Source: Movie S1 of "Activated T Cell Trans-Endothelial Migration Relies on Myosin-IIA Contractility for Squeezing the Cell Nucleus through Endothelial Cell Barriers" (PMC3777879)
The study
The authors delete the motor protein Myosin-IIA (MyoIIA) from activated mouse T cells and test how these cells cross endothelial cell layers and enter tissues. T cells from MyoIIA flox/flox mice are activated in culture, then transduced with Cre-GFP (MyoIIA KO) or GFP only (control).

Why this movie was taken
It compares both kinds of T cell in one field. Control (green) and MyoIIA KO (red) cells, labelled with different fluorescent dyes, were mixed 1:1 and perfused over a monolayer of bEnd.3 mouse brain endothelial cells (unlabelled, grey) under physiological shear flow (2 dyne/cm2 in the methods). Single panel: fluorescence over phase contrast. In phase contrast, a white ring marks a T cell body above the monolayer; the authors scored crossing by loss of the ring with stepwise darkening. Dots and coloured lines are tracking marks; arrows in the last frame are the authors' annotations. One image every 15 s for 20 min; clock in min:sec. Scale bar 20 µm.

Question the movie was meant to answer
How do control and MyoIIA KO T cells behave on the endothelial monolayer under flow, and do they differ?

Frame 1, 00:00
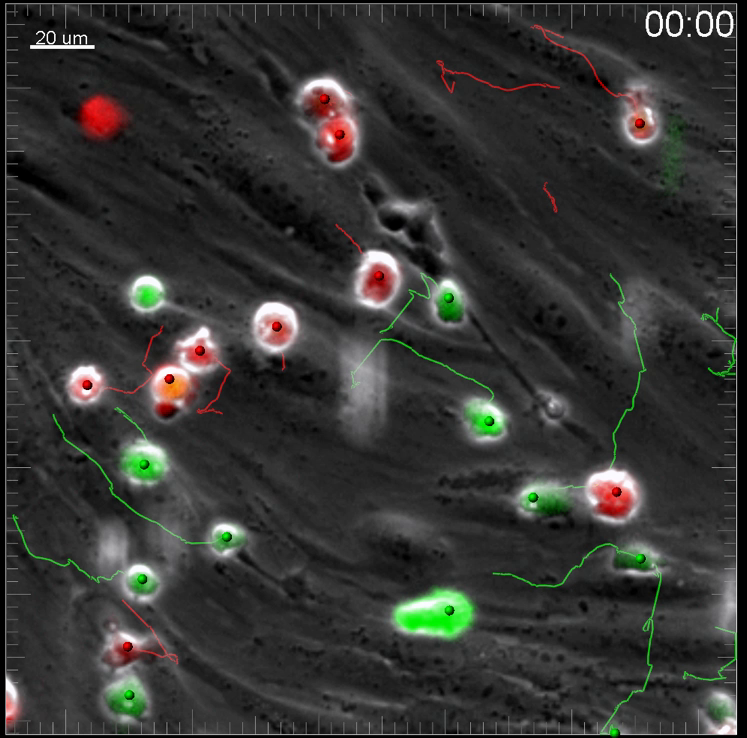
The endothelial monolayer stands in for a brain vessel wall, and activated T cells are perfused over it. Normally, selectins and integrins such as LFA-1 and VLA-4, binding ICAM-1 and VCAM-1, arrest T cells against shear. The cells then polarize, crawl in search of a permissive site and squeeze beneath the endothelium. Actin polymerization pushes the front, while MyoIIA contracts cortical actin, helps release adhesions and retract the rear, and may help force the stiff nucleus through a narrow gap. Mixing control and KO cells exposes both to the same flow and endothelium, so differences in adhesion, crawling or crossing should reflect the T cells themselves.

Both genotypes have already attached to the elongated, closely packed endothelial cells, so losing MyoIIA does not abolish firm adhesion. Most KO cells keep a strong phase ring and so sit above the monolayer; some are rounded, others irregular, one with a pointed protrusion. Several control cells also have rings, but a few are flatter and darker with weak rings, possibly already partway under. Blurred streaks are probably unattached cells carried past by flow. The drawn tracks, apparently whole paths, look longer for many control cells, but one frame shows neither movement nor crossing.

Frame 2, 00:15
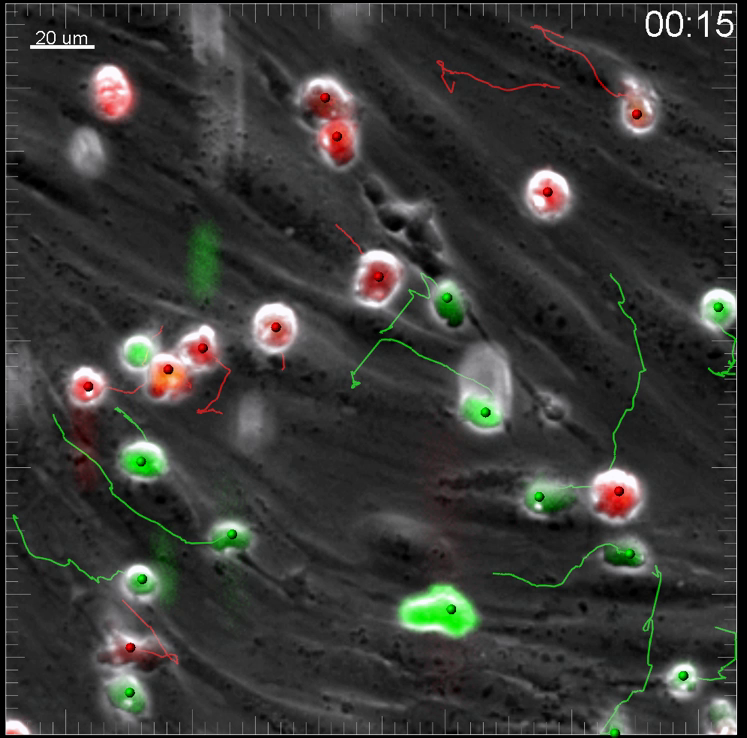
Both genotypes are still being captured from flow. A KO cell and two control cells now sit with bright phase rings on tracks that were empty 15 s earlier. Firm adhesion therefore can begin without MyoIIA, probably through integrins gripping endothelial ICAM-1 and VCAM-1. Their arrival on ready-drawn lines also supports the earlier reading that the tracks show whole paths, not distance already covered.

A round, untracked control cell appears to have shifted about 18 µm along the axis of the passing streaks, ending against the KO cluster. It may be rolling or slipping on weak bonds, though it could be a different cell.

Among attached cells, a dark, elongated control cell crawls about 4 µm, and another becomes flatter with a weaker ring, probably spreading or starting to go under. Most KO cells barely move and stay ringed, but one shifts about 3 µm and another, near the lower edge, spreads irregularly, so KO cells can still change shape. No full crossing is established yet.

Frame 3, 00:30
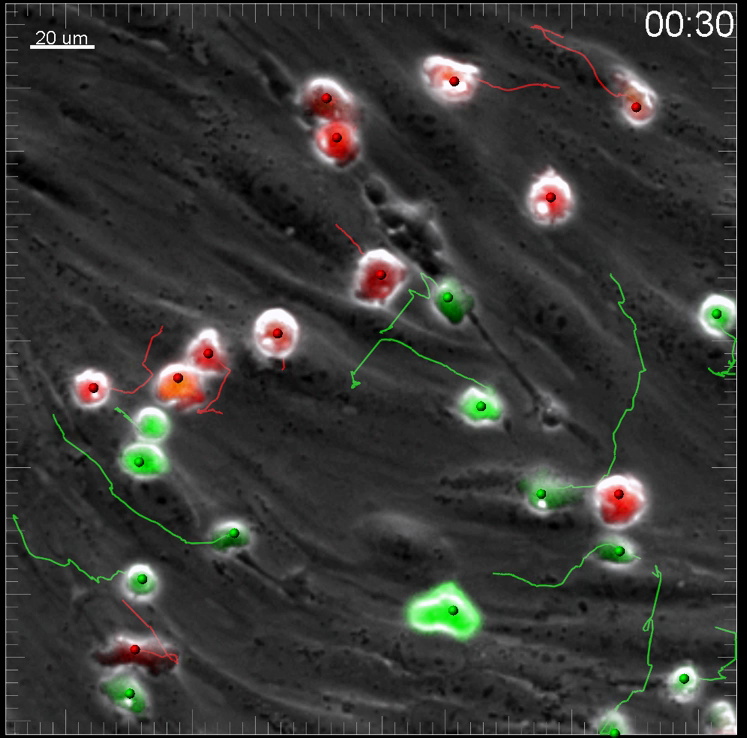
Capture from flow remains selective: some T cells hold while others slip or leave. The untracked round control cell, or one very like it, appears another 20–25 µm along the flow axis, now beside an adherent control cell. A second step in the same direction strengthens the rolling or slipping reading. An untracked KO cell has gone, probably carried away, while a newly arrived KO cell is already irregular and ringed.

Attached cells are mostly remodelling. One dark, flat control cell moves about 3 µm along its track, and another broadens with little ring left. The KO cell near the lower edge stretches to roughly 25 µm and stays dark, so without MyoIIA it can still spread, probably through actin polymerization. It may have begun going under, but flattening alone could also weaken its ring. Clustered KO cells shift about 2–4 µm, partly downstream, so crawling and flow drag cannot be separated. Most other KO cells remain ringed above the monolayer.

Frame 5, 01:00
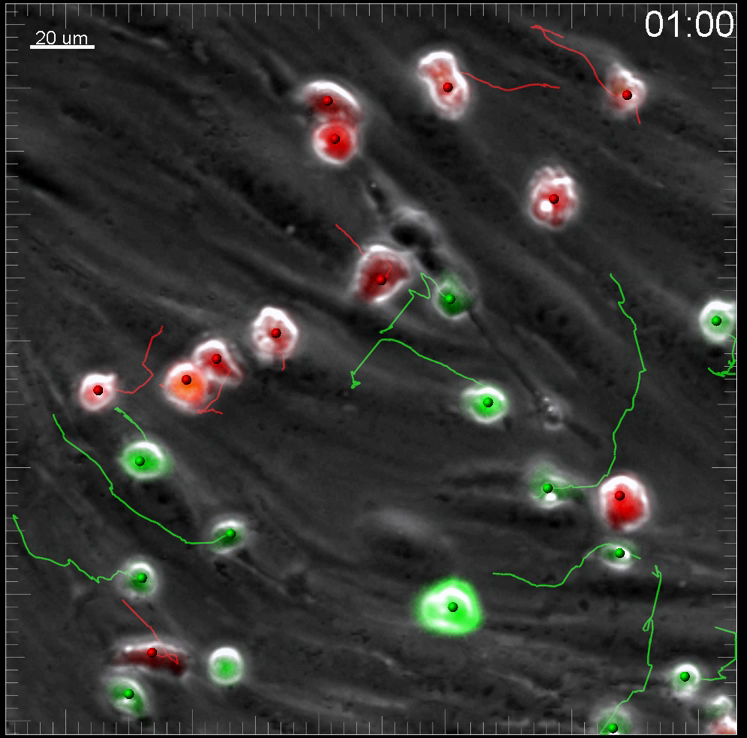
Without MyoIIA, a T cell can still crawl against the force of flow. Near the upper edge of the monolayer, a KO cell advances about 5 µm along its track, roughly opposite to the slipping cell's direction, which drag cannot readily explain. Actin polymerization probably supplies the push. The long, dark KO cell also shifts about 5 µm along its axis and partly draws in its trailing end, so some rear retraction survives. Another KO cell swings its long axis round by a large angle, yet most KO cells hardly travel.

The untracked round control cell slides about 19 µm past its neighbour; a similar cell then lies about 60 µm farther downstream. If it is the same cell, weak bonds are failing and it is speeding up, still without arresting.

The brightest control cell pulls in a broad extension and rounds up, consistent with cortical contraction. Two darker control cells regain phase rims, but the endothelium is softer-focused, so neither re-emergence nor crossing can be inferred.

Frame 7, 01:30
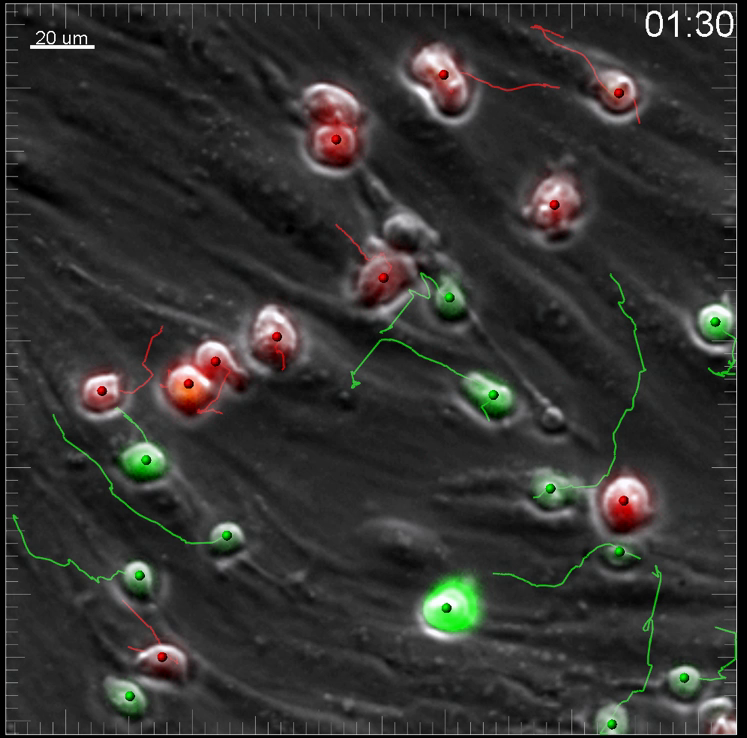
Without MyoIIA, a spread T cell can still pull itself back together. The long, dark KO cell near the lower edge shortens from about 23 to 16 µm, mostly between 01:00 and 01:15, by drawing in its trailing end while the opposite end nearly holds its place. Membrane tension, adhesion release or other contractile proteins could drive this. Its phase rim also returns, so my earlier suggestion that it was starting to go under now looks less likely, although a focus shift over the same 15 s alters many rims.

The untracked round control cell is gone by 01:15, probably swept off by shear. Having MyoIIA therefore does not guarantee firm arrest.

The KO cell near the upper edge extends away from the slipping direction and its centre advances about 4 µm, while its rear barely follows. Tracked control cells move only 0–3 µm, so controls are not yet travelling farther. One small control cell, beside the large round KO cell, darkens with a weaker ring: a possible crossing, unconfirmed.

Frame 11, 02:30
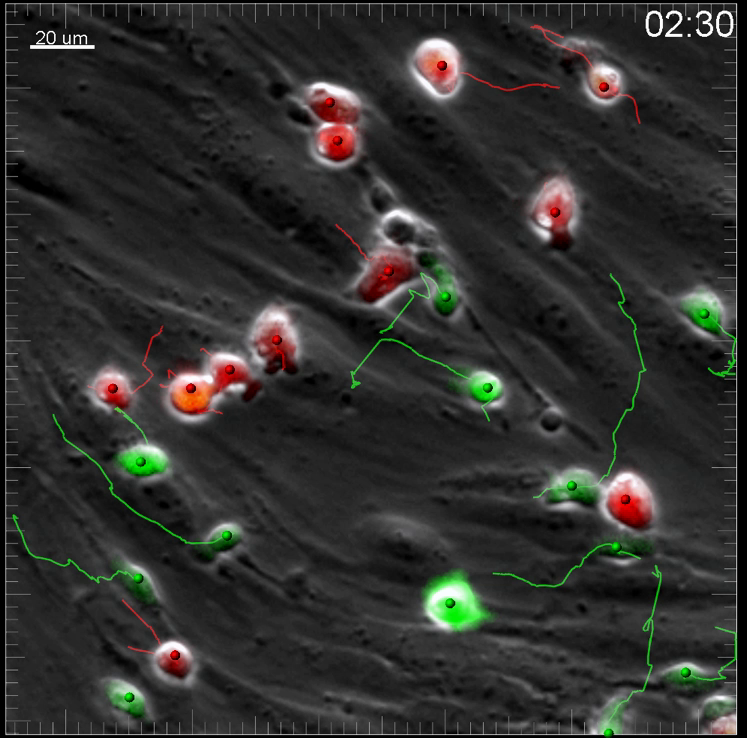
Both genotypes push out thin, phase-dark fronts, but control cells more often flatten along with them. The KO cell nearest the upper edge now has a faint, dark extension about 14 µm ahead of its still-ringed body, which follows by about 5 µm. An almost stationary KO cell just below the two near the upper edge grows a small dark foot, clearest at 02:15, and the round KO cell near the centre puts out a forked one. Actin-driven protrusion therefore does not need MyoIIA; with less contraction, the bulky body may struggle to follow, though this is a guess.

A control cell extends toward its large round KO neighbour by 01:45, and its body then advances about 7 µm. The control cell near the right margin loses its round, ringed shape and spreads. Several other controls are dark and elongated, including the small possible crosser. They may be probing or entering beneath endothelium, but flattening or the focus change by 01:45 could also weaken rings, so no complete crossing is established.

The KO cell near the lower edge is now compact and fully ringed, further weakening the idea that it was going under.

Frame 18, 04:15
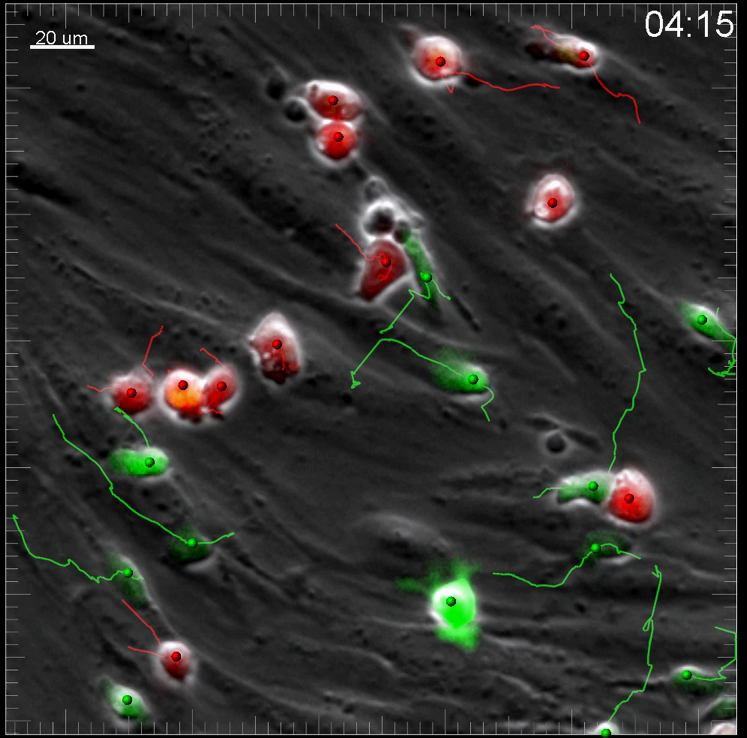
Several control cells now probably go beneath the endothelium. In the lower left, one crawls about 11 µm while its bright rim gives way, by 04:00, to a dark, flat body, the stepwise darkening expected of a crossing. Another, to the right of centre, extends a broad front by 03:00, and its ring fades as its body follows about 5 µm. The earlier possible crosser advances roughly 6 µm and stays dark, which fits migration under the monolayer better than brief flattening. The brightest control cell sends out lamellae on two sides but keeps its ring.

Near the upper edge, the KO cell brings its body forward about 12 µm, elongates, and its labelled front darkens. My guess that the body struggles to follow looks too strong here, and this cell may be starting to cross. The KO cell just below the upper-edge pair instead withdraws its foot by 03:30 and becomes compact and ringed, a probing attempt that probably failed. The round KO cell near the centre keeps its forked foot, yet its body hardly moves. Most other KO cells also remain above the monolayer.

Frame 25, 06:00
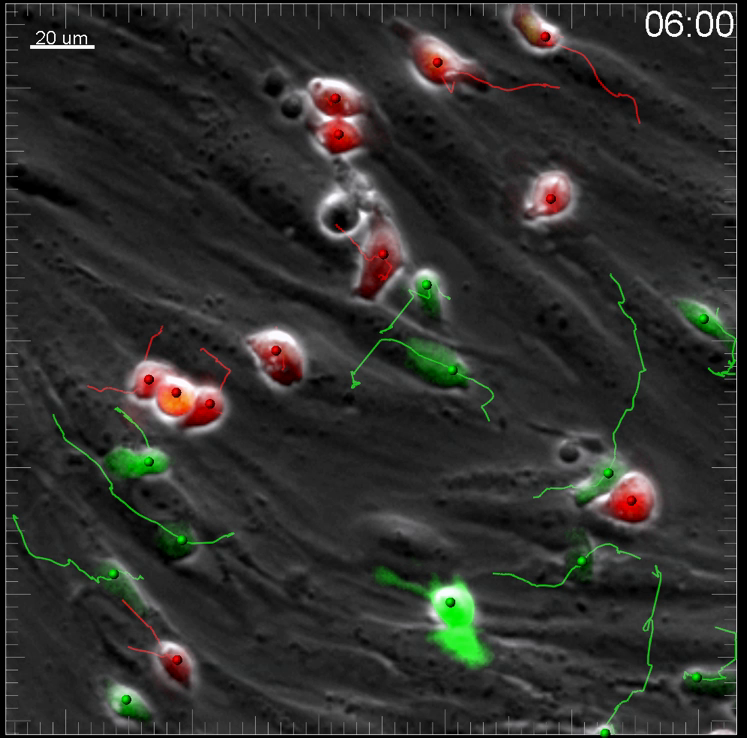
Control cells probably beneath the endothelium keep migrating there. The one right of centre advances about 7 µm, losing nearly all its rim to become a broad, dark, flat body, which makes its crossing more convincing. The small earlier crosser moves another 6 µm and stays dark. Crossing is not one-way for every control, though: beside the central dark KO cell, an elongated control draws in its long extension between 05:00 and 05:30, rounds up and regains a ring. Dark elongation can thus be reversible probing. The brightest control lengthens one thin process and one broad lamella while its ringed body stays put, perhaps exploring two routes.

KO cells mostly remain ringed. The one near the upper edge crawls about 13 µm with a dark front but a persistent bright rim at its rear, so motility survives and my suggested crossing remains incomplete. Its KO neighbour stretches with little net travel. The three clustered KO cells pull closer and pivot, perhaps through mutual adhesion, rather than dispersing.

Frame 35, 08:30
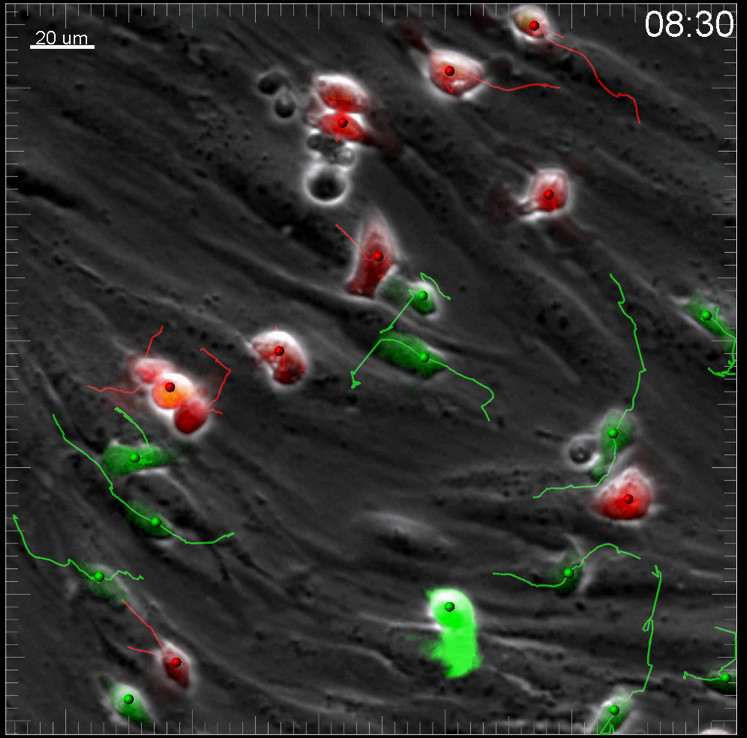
KO cells can push thin processes into or under the endothelial layer, but their bulky bodies do not follow. The lower cell of the upper KO pair grows a dim, dark process from about 06:30. The round KO cell to its right extends faint processes on two sides, and one KO cell near the upper edge carries them at both ends while its body drifts back about 5 µm. All three bodies stay ringed. This revives the idea I called too strong at 04:15: without MyoIIA contraction, the nucleus-containing body or rear is probably harder to draw through. The other upper-edge KO cell still advances 5 µm, so motility persists.

Controls go further. The one near the right margin loses its last clear rim by about 07:00 and becomes dark, probably crossing, and the broad dark one near the centre moves about 10 µm, probably beneath the monolayer. The control beside the large round KO cell also travels about 12 µm, but its pale margin leaves its level uncertain. The brightest control withdraws its thin process by 07:45 but keeps its broad lamella, supporting two-route probing. The control that rounded up earlier extends a dark front again, its body still partly ringed, perhaps a second attempt.

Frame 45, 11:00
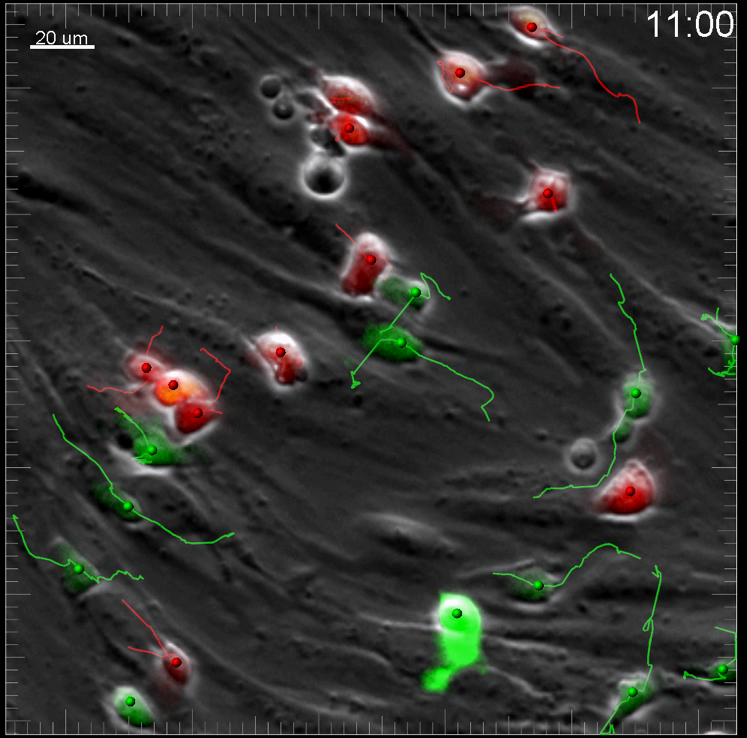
Control cells probably under the monolayer are now migrating steadily, while KO cells keep probing without bringing their bodies through. Two dark controls, one right of the brightest control and one in the lower left, each cover about 10 µm. The control beside the large round KO cell advances about 14 µm, pulling a thin neck and small rear lobe behind a leading bulge; whether it is above or below is unclear from its pale margin. This shape could be a body passing a constriction or a tail lagging on adhesions.

The brightest control swaps a broad lamella with side lobes for one narrower process from about 09:45, but its body stays ringed and nearly still. MyoIIA therefore does not guarantee quick crossing.

KO bodies all remain ringed. One near the upper edge thins one of its two processes to a fine strand by 11:00 while the opposite, dark process lengthens from about 8 to 15 µm, as if one front begins to win. The compact KO cell near the lower edge fans out a faint process, and the central KO cell shortens. Even the large round KO cell shows a faint, dark extension while its body barely moves. Protrusion and partial retraction thus work without MyoIIA, consistent with the defect lying in moving the bulky body or nucleus, though the nucleus is not visible here.

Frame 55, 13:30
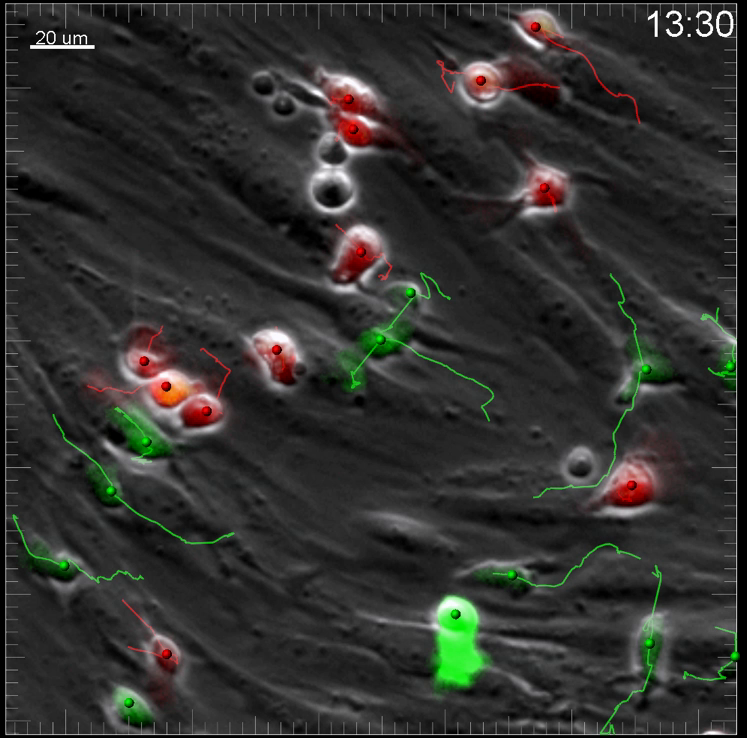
The KO cells' defect looks increasingly like failure to bring the bulky body after a successful protrusion. One KO cell near the upper edge widens a dim, phase-dark process, probably under the endothelium, to roughly 20 µm long. From about 11:45 its body rounds up and shifts about 7 µm toward that process, so some pulling survives, but the ring stays complete. The upper cell of the left KO cluster spreads a broad dark foot beyond its ringed body. The KO cell just below the upper-edge pair has a fixed, ringed body with dark processes in several directions, as if no one front wins.

Dark controls move their bodies along or redirect them. The broad one near the centre sends a front about 16 µm ahead by 11:15, barely joined to its body, and the front then swells, as if contents stream through a narrow neck. Behind it, the control beside the central KO cell draws back its second front and from about 11:45 opens a third in a new direction, toward that neighbour, still with a small ring. The control right of the brightest elongates and moves about 9 µm.

Controls vary, however. The brightest re-broadens its process without moving its body, and one in the lower right travels about 16 µm but gains a halo by 13:00, so it may be above the monolayer.

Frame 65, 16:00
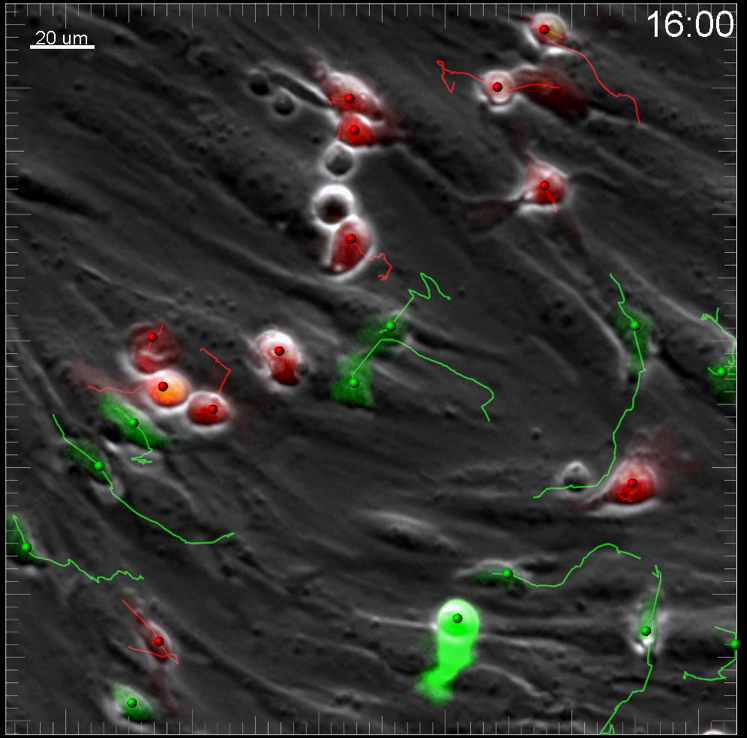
A control cell completes what failed before: the one beside the central KO cell, after abandoning two fronts, draws its body along its third. Its small remaining ring is present at 14:15 and gone by 14:45 as the body moves about 12 µm, so the final step is quick and the earlier fronts were probably failed probes. Actin could extend the front while MyoIIA squeezes the body through, though force is not visible here. The broad dark control ahead of it gathers its body into its own new front, about 16 µm on, and the one beyond the large round KO cell elongates and moves about 14 µm.

A T cell lacking MyoIIA now probably crosses too. In the left cluster, the upper KO cell's dark foot enlarges while the ringed part shrinks; its ring fades from about 14:15 and is nearly gone by 15:30, leaving a flat, dark cell. The KO cell near the upper edge is close behind: its dark process enlarges while its ringed body shrinks from roughly 13 to 10 µm across, as if contents were moving into the process. The lower-edge KO cell elongates as its rim thins. Crossing without MyoIIA may therefore be slowed rather than blocked. The multi-process KO cell stays fixed and ringed, while the brightest control still holds its body above the monolayer.

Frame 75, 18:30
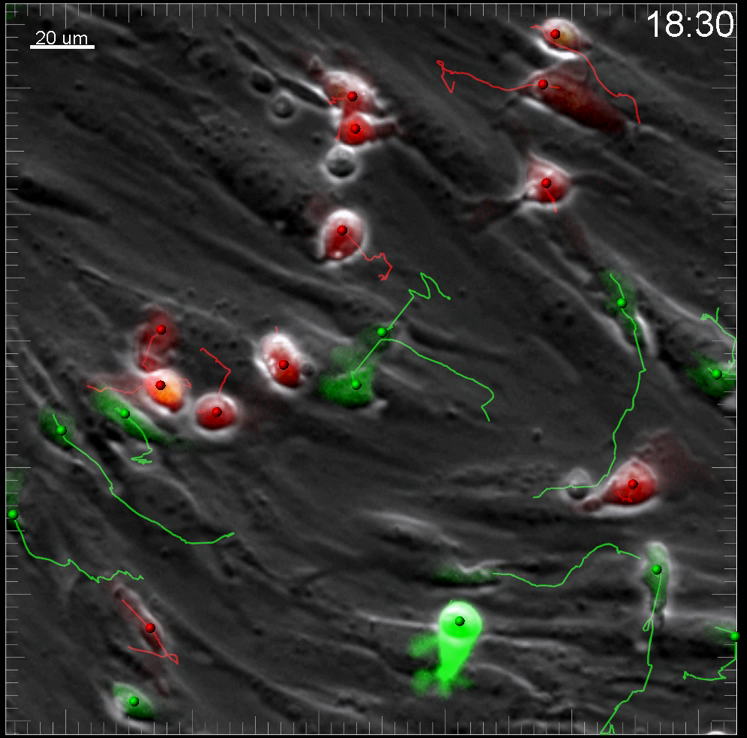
More T cells lacking MyoIIA now pull their bodies through, so the motor is not strictly required for crossing. The KO cell near the upper edge still has a small ringed body at 16:45, a remnant at 17:15 and none by 17:45. Only a dark, elongated cell about 28 µm long remains, probably beneath the endothelium, with a bright sliver along one flank. Its process was already wide by 13:30, so preparation took minutes but the last step under one. The KO cell near the lower edge changes more gradually: it stretches into a narrow, dark strip over 25 µm long, and by about 17:30 only a thin bright edge is left of its rim, so it too has probably gone under. The clustered KO cell that lost its ring earlier stays flat and dark. Actin-based pulling, membrane tension or other contractile proteins such as another myosin II might substitute, or some MyoIIA may persist; none is visible here.

Most KO cells still fail: the multi-process cell and many others remain ringed and fixed. Dark controls in the lower left and right of the brightest control advance roughly 11–16 µm. The lower-right control moves about 19 µm with a bright rim, probably above the monolayer, and the brightest sprouts new lobes without advancing its body.

